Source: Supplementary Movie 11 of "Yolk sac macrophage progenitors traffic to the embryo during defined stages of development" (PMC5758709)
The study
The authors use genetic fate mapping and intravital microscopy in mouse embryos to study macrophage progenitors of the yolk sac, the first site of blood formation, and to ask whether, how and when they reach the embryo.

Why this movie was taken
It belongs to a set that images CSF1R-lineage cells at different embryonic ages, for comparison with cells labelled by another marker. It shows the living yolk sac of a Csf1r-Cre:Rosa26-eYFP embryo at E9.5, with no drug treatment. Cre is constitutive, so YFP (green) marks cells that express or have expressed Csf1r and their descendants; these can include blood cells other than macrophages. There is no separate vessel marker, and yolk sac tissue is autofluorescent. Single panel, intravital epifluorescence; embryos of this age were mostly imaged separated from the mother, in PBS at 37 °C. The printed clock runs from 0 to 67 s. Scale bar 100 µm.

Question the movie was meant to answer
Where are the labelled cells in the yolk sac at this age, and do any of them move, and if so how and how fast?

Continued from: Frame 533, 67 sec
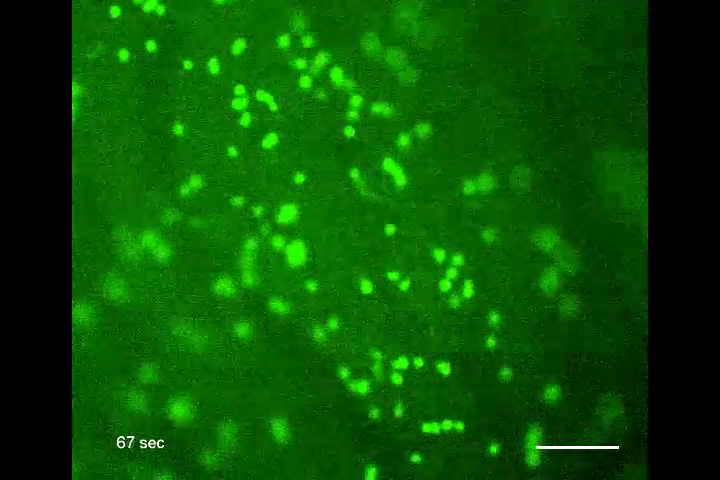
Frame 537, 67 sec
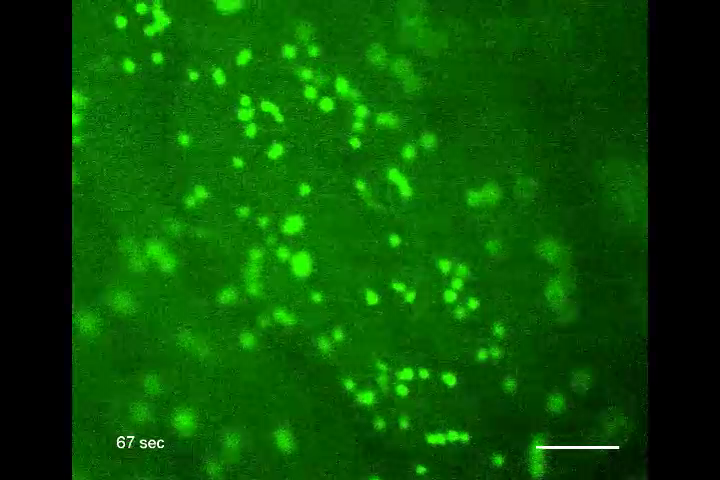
Blood flow carries one labelled cell through the compact group without holding it there, which backs up the fast passage I had just inferred. The group member that had become brighter and longer is short and round again, and a new YFP cell lies about 65 µm farther along, beside two settled cells. If this is the same cell, it covered nearly equal distances in two steps of just under half a second each, so it runs at about 150 µm/s without slowing as it passes settled neighbours. Close contact in the image therefore need not mean adhesion; the cells may lie at different depths, or the vessel may be wide enough to pass.

Blurred cells at the darker edge also advance, by about 50 and 75 µm if paired correctly, while far upstream one apparently moves 40 µm. All head toward the row's side, suggesting parallel, unequally fast channels. The other group members and the row shift about 14 µm with the wall.

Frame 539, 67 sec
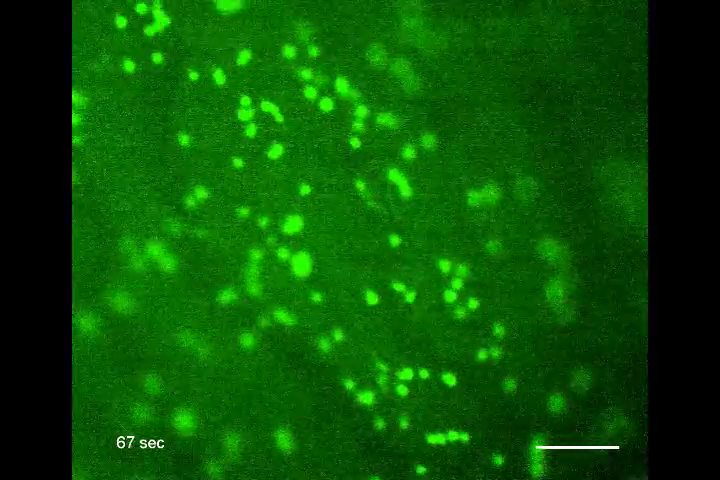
Neither the circulating nor the settled YFP cells visibly move over this last fraction of a second. The cell that had just run past the compact group still lies beside its two settled neighbours. At its earlier pace of about 150 µm/s it should have travelled tens of µm if blood were flowing normally for the roughly quarter of a second suggested by frame numbering. The blurred cells at the darker edge and upstream are equally still, and so is the wall.

Such complete stillness, down to the outlines of cells that were in transit, is more likely one exposure shown again than a pause between heartbeats, because earlier positions also changed only in steps of about 0.4 s. These frames therefore give no evidence that flow stopped or that the travelling cell adhered, and they leave the earlier picture unchanged: a held majority and a blood-borne minority.

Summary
The E9.5 yolk sac holds many Csf1r-lineage cells, and blood flow carries a minority of them past a majority that stays in place. Settled cells ride on a wall that jerks by up to about 25 µm and drifts roughly 120 µm overall; about two thirds of the places occupied in the first 6 s are still occupied at the end. Travellers head mostly from the bent cluster toward the row through several channels, in steps that mostly imply 90–180 µm/s. The best-followed runs keep about 130–160 µm/s (near 9 s) and 90–130 µm/s (near 60 s) over several successive views.

Cells also pass between the two states. A visitor stops against a pair at 7 s and is released at 14 s; another is held above the row from 12 to 36 s, then swept on; one cell that held for about 45 s lets go and drifts at 5 µm/s. The row gains its fourth member at 25–27 s. Flow, presumably driven by the embryonic heart, probably moves all travellers, with narrow channels, slow branches or endothelial contact holding some back. Most sharp cells are compact and round, as expected of progenitors, immature macrophages or other blood cells.

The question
This movie answers partly. Labelled cells lie throughout the imaged wall, singly, in pairs and in files, but without a vessel marker I cannot separate tissue-resident cells from cells held inside vessels; the catches and releases indicate that at least some held cells are intravascular. In another Csf1r-Cre study most labelled E9.5 yolk sac cells were likewise round or ovoid, with about 7% flat and built into the vessel wall (PMC5341067). It does show clearly that some move: passive transport mostly at about 90–180 µm/s, and slower travel from under 1 to about 15 µm/s. One new view every 0.44 s is too coarse to resolve the heartbeat, and values resting on a single pairing, such as 230 µm/s, are uncertain. No crawling is detected, but 67 s on a shifting wall would miss slow migration. YFP cannot identify macrophages, and arrival in the embryo is not shown.

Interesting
1. Labelled cells are caught for seconds to tens of seconds and then let go, often starting slowly before being swept away. I am fairly sure of the holding times and slow speeds but not the cause: weak adhesion, narrowing or sluggish flow could each do it. In other work, a yolk sac EMP-derived cell that had entered a vessel moved far more slowly than its circulating neighbours, and flow promoted release through nitric oxide (PMC5341067). Imaging perfused vessels with a plasma dye and blocking integrins or selectins, while monitoring heartbeat, would separate these; flow may also differ in separated embryos.

2. Touching cells and files can form or split within seconds, and the row's fourth member and the second cell above the row both arrived from elsewhere. Proximity need not mean shared descent, which matters for reading clones. I am confident for these contacts, but the row's other three cells could still be sisters. Sparse multicolour labelling and longer imaging would test this.

3. A dim, thin, elongated body stays near the bent cluster throughout, unlike the round cells, and fast travellers repeatedly pass along it (for example near 22, 24 and 60 s), so it probably lies in or beside a vessel wall. It could be a labelled endothelial-like cell, a spread macrophage or an autofluorescent vessel edge. Confidence in its identity is low. Confocal imaging with endothelial (CD31) and macrophage (F4/80, CX3CR1) markers, plus Cre-negative controls, would decide.

